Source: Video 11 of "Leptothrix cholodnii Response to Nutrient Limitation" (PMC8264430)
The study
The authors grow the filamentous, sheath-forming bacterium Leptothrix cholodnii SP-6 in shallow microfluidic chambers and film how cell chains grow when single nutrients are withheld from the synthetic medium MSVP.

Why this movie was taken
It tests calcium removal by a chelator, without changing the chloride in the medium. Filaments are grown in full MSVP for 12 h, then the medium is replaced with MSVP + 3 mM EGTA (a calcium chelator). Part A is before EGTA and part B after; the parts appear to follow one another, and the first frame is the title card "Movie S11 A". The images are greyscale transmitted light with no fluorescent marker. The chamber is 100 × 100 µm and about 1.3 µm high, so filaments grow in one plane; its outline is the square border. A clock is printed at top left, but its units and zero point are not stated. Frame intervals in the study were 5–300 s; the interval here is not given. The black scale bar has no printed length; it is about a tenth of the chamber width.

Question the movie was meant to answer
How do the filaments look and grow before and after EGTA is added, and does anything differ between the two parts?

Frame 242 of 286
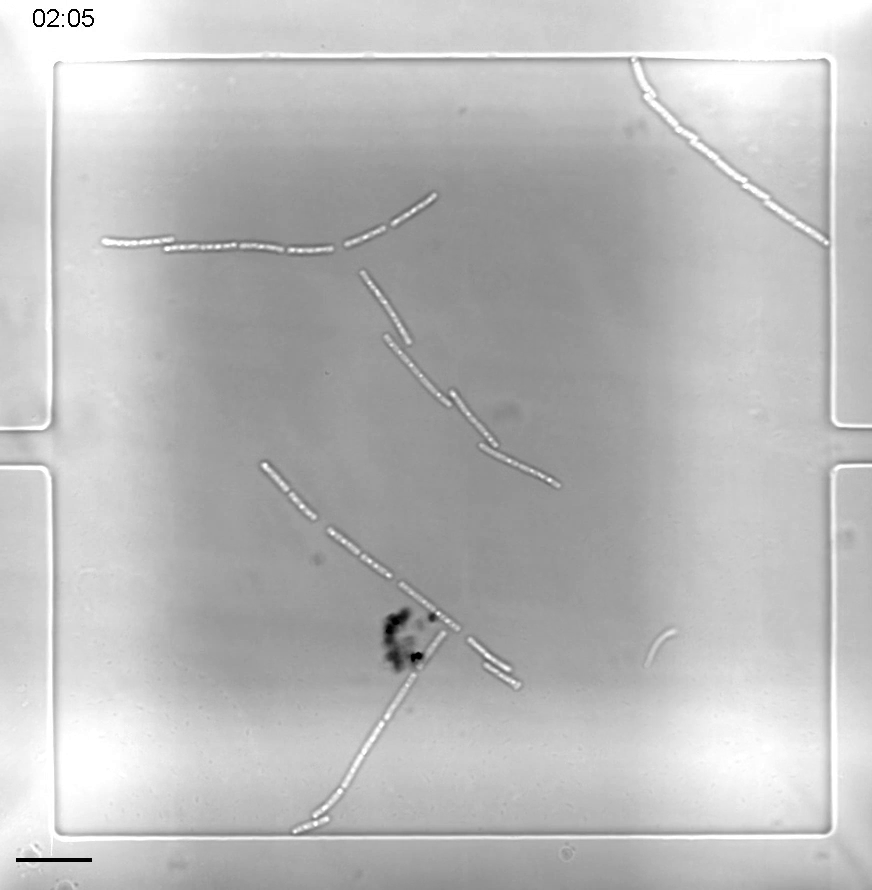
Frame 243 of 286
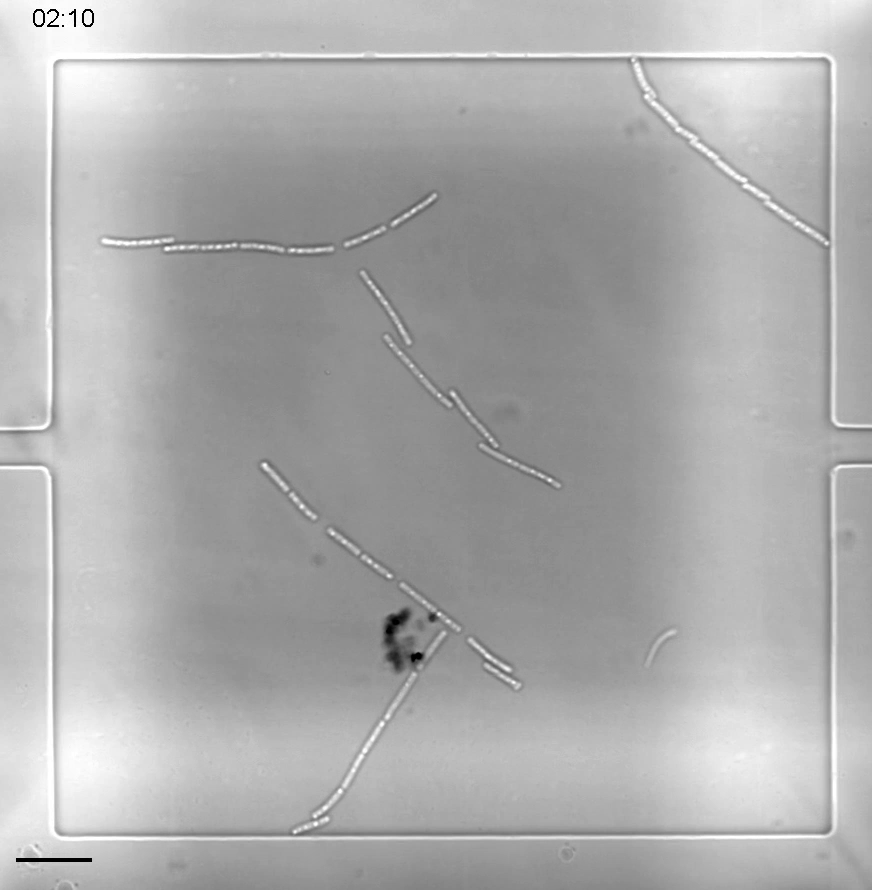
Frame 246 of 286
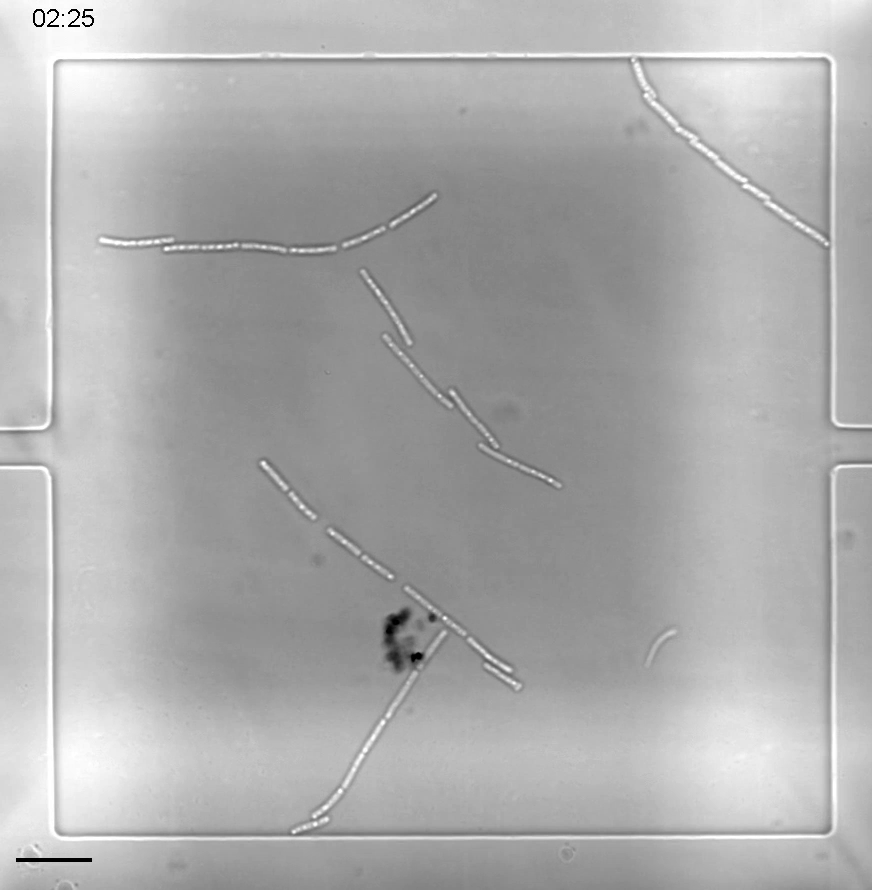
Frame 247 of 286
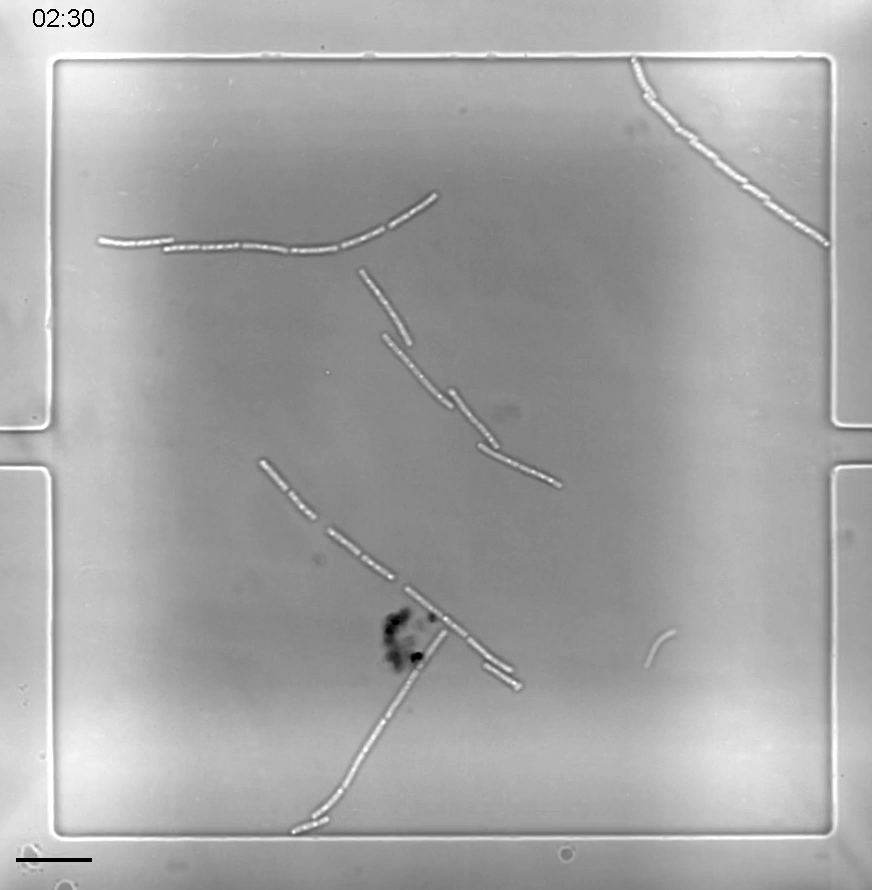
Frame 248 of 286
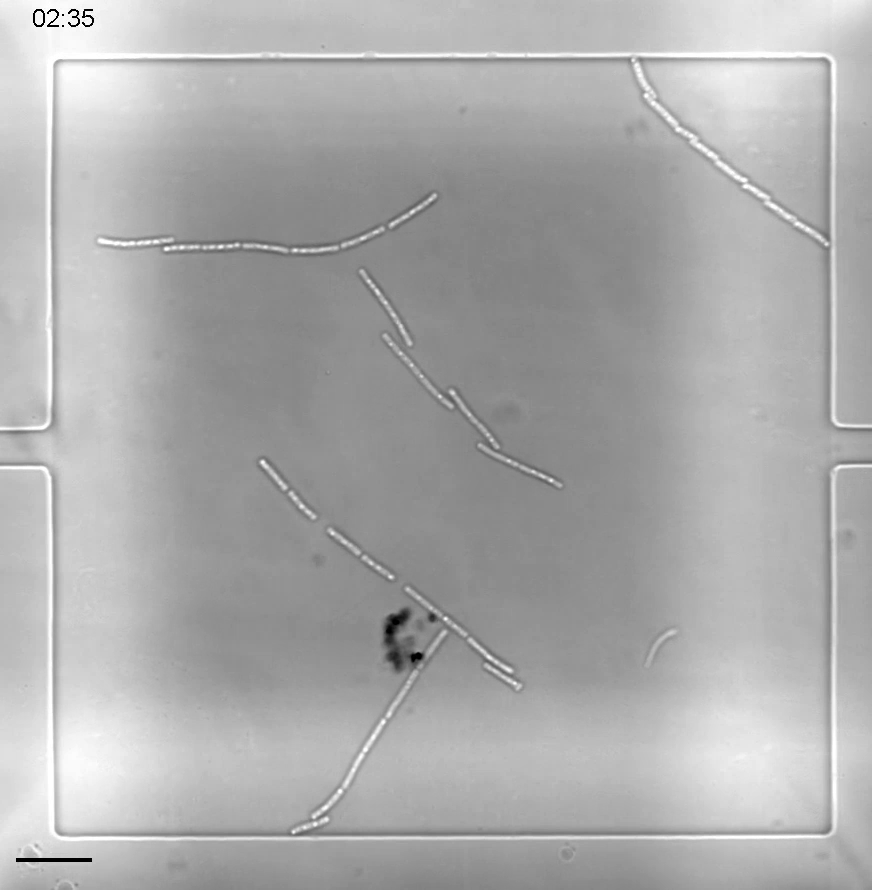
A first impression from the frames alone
The topmost chain shears near its free tip, where simple pushing predicts the least compression. Seen: between about 01:00 and 01:30 the leading segment slips beside the next one although the tip is still in open space. From about 02:50 the main part slides past it without dragging it. Established mechanics: in a chain pushed from a held end against uniform drag, compression is highest near the held end and falls to zero at the free tip. Failure at the tip therefore does not fit the idea that compression alone chooses the break point. Inference: the end segment may have formed its own surface hold, or end junctions may be weaker or less sheathed. The overlap pieces at the advancing ends of the other chains could share this cause, although the lowest chain is near a wall.

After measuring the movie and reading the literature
Chain's front piece stalls; rest slides past
In some calcium-starved chains of a sheathed bacterium, the front piece breaks loose in open space, its back end stays in place while its front keeps growing, and the rest of the chain slides past it.

What cannot be tested comes first. No adhesion measurement, sheath stain at these pieces or faster imaging is available, so the cause is inferred. Supplementary Figure 11, which shows this experiment, could not be displayed.

A Leptothrix chain is a row of cells in a secreted sheath. When EGTA removes calcium the chain falls into pieces, as the authors report. The first reader noticed that the topmost chain failed beside its free tip, where a pushed chain should be least compressed.

The event is real. The tip piece shifts sideways at 01:00-01:10 with at least 7 µm of open space ahead. It does not slow long beforehand: the offset comes one to three frames before the clear slowdown, which counts against a hold as the trigger. The rear end then stays within 1-2 px for about three hours while the front grows on. The next piece overruns it, stalls, is pushed slightly back, and restarts at 02:50, sliding past without moving it. The background is fixed to 0.15 px, and other chains jump at other times.

How general is it? The rear end stayed fixed in four of eight separated tip pieces: two in Movie 11B and two in Movie 10, where calcium is omitted. It moved in the other four. Both end pieces of the middle chain here grew at both ends, which shows the measurement can detect a free rear. Tip-first shear in open space occurred in three of six arms whose order could be followed. I saw none in full medium or without carbon, at coarse sampling.

The mechanical paradox is weaker than it looked. In an intact chain under uniform friction, compression rises away from the tip. But this chain was already gapped, and before the slip every gap behind the second piece widened while the tip gap closed; growth gave 43 of the tip's 59 px. That was measured in one chain. Traction by the leading pieces and sheath relaxation are both possible.

My reading is a weak, poorly sheathed junction, plus a rear hold in the four fixed pieces only. The fixed rears are seen; adhesion is not, and the authors infer weaker adhesion without calcium.

Apex cleavage is already known in Leptothrix, the paper describes loose fibrils at tips, and Figure 3A marks a near-tip break. What remains new is the fixed rear in half of the tip pieces and the stepwise sliding past. Kunoh 2020 was not read. This is a modest new case of a known kind.

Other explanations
1. Weak tip junction alone, with ordinary drag afterwards (0.3). For: offset precedes slowdown; loose nanofibrils at tips and no visible sheath on new growth; half of the tip pieces show no hold. Against: 4 pieces extend at the front only, while the middle chain's two end pieces extend at both ends, so one-sided growth is not what every free piece does.
2. Fixed rear caused by contact or balance of forces from the neighbouring piece, not by adhesion (0.1). For: all four lie beside another piece. Against: S1's rear stays put while S2 moves back, stalls and moves forward.
3. Local chamber feature, roof height or a speck (0.06). For: the top chain's tip piece lies in the bright zone near faint marks. Against: the other three fixed pieces are in the dark middle, and S1's front grows past the marks.
4. Flow pulse, drift or splicing (0.04). Against: stable background; chains jump at different frames.
Separate, untested: gap widening in the top chain could mean traction by the leading pieces, or relaxation of the sheath.

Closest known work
PMC5037351 (opened in passages), nearest: Leptothrix OUMS1 filaments cleave repeatedly at the apex and release short pieces in complete medium. Same: tip breakage in the genus. Left as new: rear fixed in 4 of 8 tip pieces, and the chain sliding past in steps.
PMC8264430 (source, opened): calcium loss fragments chains; near-tip break in Fig. 3A. No break-position or motion analysis seen.
PMC6533293 (opened in passages): in growing B. subtilis chains compression rises from tip to centre under uniform friction; supports the reader's premise for an intact chain. Those chains buckle, they do not split.
PMC9719553 (opened in passages): over 95% of microtubule breaks in a gliding assay follow pinning of the leading tip, through strong bending. Similar idea, different system; our tip pieces barely bend before the slip.
PMC11178357 (abstract only): self-buckling of gliding cyanobacteria.
Kunoh et al. 2020, cited by the source, was not found and not read.

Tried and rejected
Wall contact at the slip: rejected for the top chain. Drift or splice: rejected. Common flow jerk: not supported by four other kymographs. 'Tip pieces always anchor': rejected, 4 of 8. 'Chains break first at the tip': not general, 3 of 6 followed arms; the middle chain was already broken in three places by frame 217 and the top-right chain breaks inside. Gap widening as a general sign of traction: not claimed, one chain measured. Part A gap counts by threshold are unreliable at frames 120 and 126. Automatic segmentation in Movie 10 splits pieces, so only end positions checked by eye were used. In Movie 10 the third chain's tip piece is cropped at its front; only its rear was used.

